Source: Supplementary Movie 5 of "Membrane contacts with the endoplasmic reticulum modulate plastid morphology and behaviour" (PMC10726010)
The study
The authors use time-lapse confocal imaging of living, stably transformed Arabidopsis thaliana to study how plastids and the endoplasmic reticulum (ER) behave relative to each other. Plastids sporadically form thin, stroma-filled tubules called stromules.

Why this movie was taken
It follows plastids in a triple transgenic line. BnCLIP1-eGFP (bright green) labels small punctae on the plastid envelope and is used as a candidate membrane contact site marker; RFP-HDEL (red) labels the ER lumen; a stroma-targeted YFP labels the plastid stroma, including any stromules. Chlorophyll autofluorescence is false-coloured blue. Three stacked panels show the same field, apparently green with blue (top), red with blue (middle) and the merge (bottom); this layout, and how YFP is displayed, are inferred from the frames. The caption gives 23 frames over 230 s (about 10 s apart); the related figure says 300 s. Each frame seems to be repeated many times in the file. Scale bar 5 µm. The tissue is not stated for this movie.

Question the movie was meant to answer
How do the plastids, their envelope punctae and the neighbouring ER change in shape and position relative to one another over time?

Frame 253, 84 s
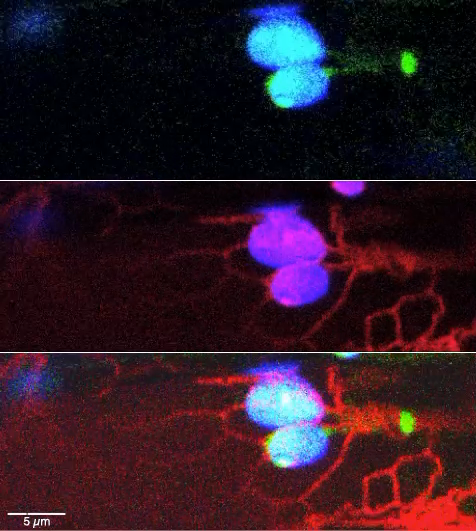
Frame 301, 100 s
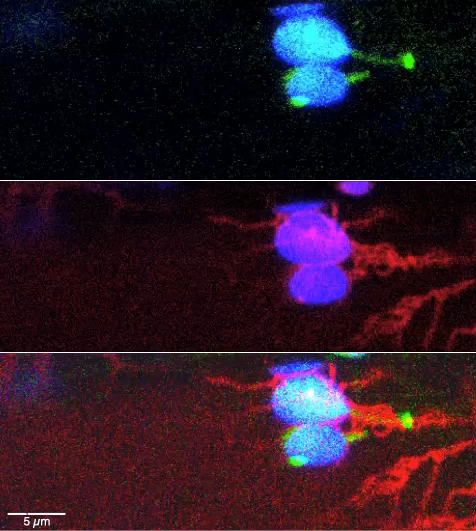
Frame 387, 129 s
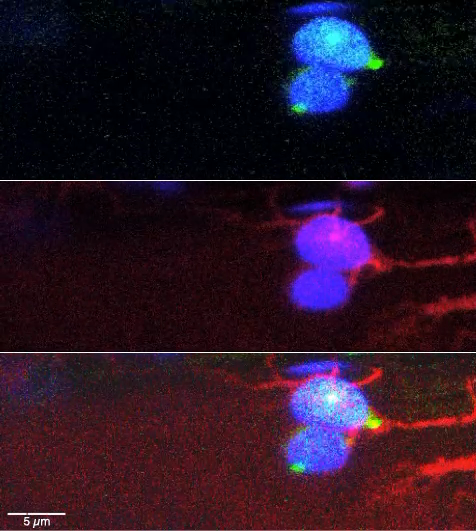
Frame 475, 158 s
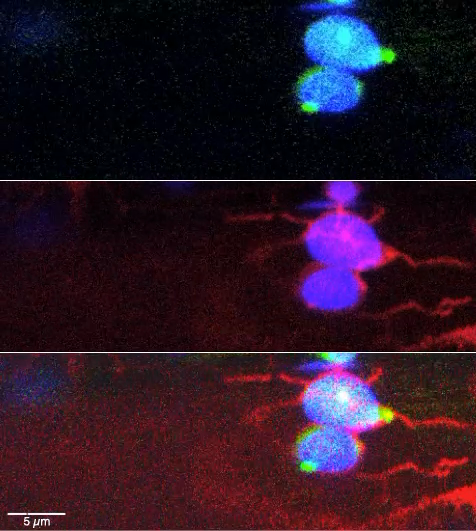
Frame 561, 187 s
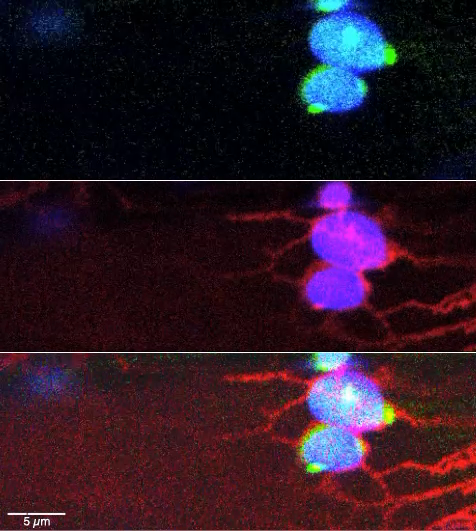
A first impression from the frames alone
The stromule snaps back by about 4 µm, yet an ER tubule still meets the puncta. Seen: the puncta goes from well ahead of the body at 112 s to its tip by 118 s, while the body hardly moves. Afterwards a single thin ER tubule runs to the retracted puncta, nearly straight at first and kinked by about 158 s. Inference: whatever held the tip forward failed, but the local ER was drawn back or extended with it. This is the movie's strongest sign of ER-envelope linkage. It also suggests that the forward grip and the ER association are different things. A tubule already lying along the stromule could look the same.

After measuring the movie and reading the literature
Stromule retracts with no visible ER break
In one filmed event, a plastid's thin tubule shortened by about 6 µm in some 14 seconds while the ER strand ahead of it showed no gap and narrowed to a single thread that still reached the retracted tip.

What could not be tested comes first. This is one event. ER material cannot be tracked along a smooth strand, the colours were excited together with overlapping YFP and RFP windows, there is no cytoskeleton marker, and none of the five other movies could serve as a repeat.

A stromule is held out from its plastid and then lets go. The file has a new image about every 2 s. The CLIP1 punctum at the larger plastid's stromule tip moves back about 6.5 µm in about 14 s, reaching about 1 µm/s, while the plastid's front edge advances about 1 µm. The first reader's 4 µm is too small.

ER still meets the retracted punctum: the red ridge from 6 px ahead of it shows no gap in 13 of 13 images. But the ER was there already. Before retraction two rails ran beside the stromule and on past its tip. During it, the band ahead narrowed from about 19 to 8 px while another ER strand stayed about level. A kink stayed at x 406-410 in 6 of 6 images while the punctum covered its last 2.7 µm; for the earlier part its position rests on the eye and a partial ridge trace, and the automatic search did not find it there. The simplest reading is a stromule sliding back along an ER sleeve that then closes. That is the first reader's own alternative, and it weakens the claim of strong evidence for linkage. That forward hold and ER proximity are separable remains an inference.

Against this reading, one tracking step shows the ER moving back 17 px, as far as the punctum, although the net over five steps was 11 px against 44. A small red spot also travels with the punctum, either attached ER or colour leak. The narrowing begins before the fastest steps, so an ER change may be cause or effect.

The source paper shows the retraction in Figure 4 and attributes it to a break between punctum and ER. For the larger plastid I see no such break, and panel 8 shows the ER strand meeting the punctum; the arrowed breakpoint lies beside the smaller plastid's stromule. A break of molecular contacts remains possible, so the paper's claim is unproven rather than disproved.

The nearest opened paper, PMC5815851, already describes ER channels around stromules and ER reorganising after stromule movement along microtubules. What is left is modest: in one event, ER rails narrow to one tubule on retraction with no visible gap. Two older papers on stromules and ER could not be opened. Sequential two-colour imaging of many retractions with a microtubule marker would decide.

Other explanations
1. ER tubule attached at the punctum and drawn back or extended with it (first reader): ~20%. For: travelling red spot; the -17 px step; tubule height near the punctum follows punctum height (Spearman 0.75 at +10 px). Against: strand present beforehand; kink does not follow over images 57-62; the height correlation is still 0.59 at +50 px, so mostly shared drift, and step-to-step 0.31.
2. Retraction caused by a break between this punctum and the ER (paper): no visible break in 13 of 13 images; a break below resolution, or within the untested 6 px, remains possible. ~15%, not exclusive of the best explanation.
3. Cytoskeletal release with ER remodelling following: compatible with the best explanation, no marker here; precedent in a check. Untested.
4. Focus change or colour leak as the whole effect: ~5%. Control strand level over images 53-58. Red at the smaller plastid's punctum (green 166-246 versus 228-250) is mostly no higher than its body, against strong GFP leak; but its green was often dimmer, the larger punctum's green saturates, and YFP leak is possible.
5. ER change as cause: the band begins to narrow in images 54-56, before the two fastest steps. One event, cannot tell.

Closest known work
Nearest: PMC5815851 (Kumar 2018, passages opened). Same: ER forms channels around stromules, and ER reorganises after stromule movement along microtubules; retracting tips had limited microtubule contact and could pause at actin. Different: N. benthamiana, no CLIP1 marker; passages read describe extension. Left as new: in one event, ER rails narrowing to one tubule during retraction with no visible ER gap at the CLIP1 tip.
PMC10726010 (source, opened): same event, read as a contact break.
PMC4719081 (review, passages opened): ER cage and stromules co-aligned with ER tubules.
PMC3091094, PMC3172846 (Schattat 2011a,b): tried, not available; they could contain this and were not tested.
PMC5995270: abstract opening only.

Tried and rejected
Template matching of ER texture: unstable, one step against my reading, reported above. Height-following of the tubule end: confounded by common drift. Red versus green spot offset: mean 0.9, 1.6 px, variable, cannot separate ER patch from leak. Body red/green comparison: confounded by ER cage and stroma. Automatic kink search outside images 57-62: unreliable. Video 6 as a repeat: ER too dense.

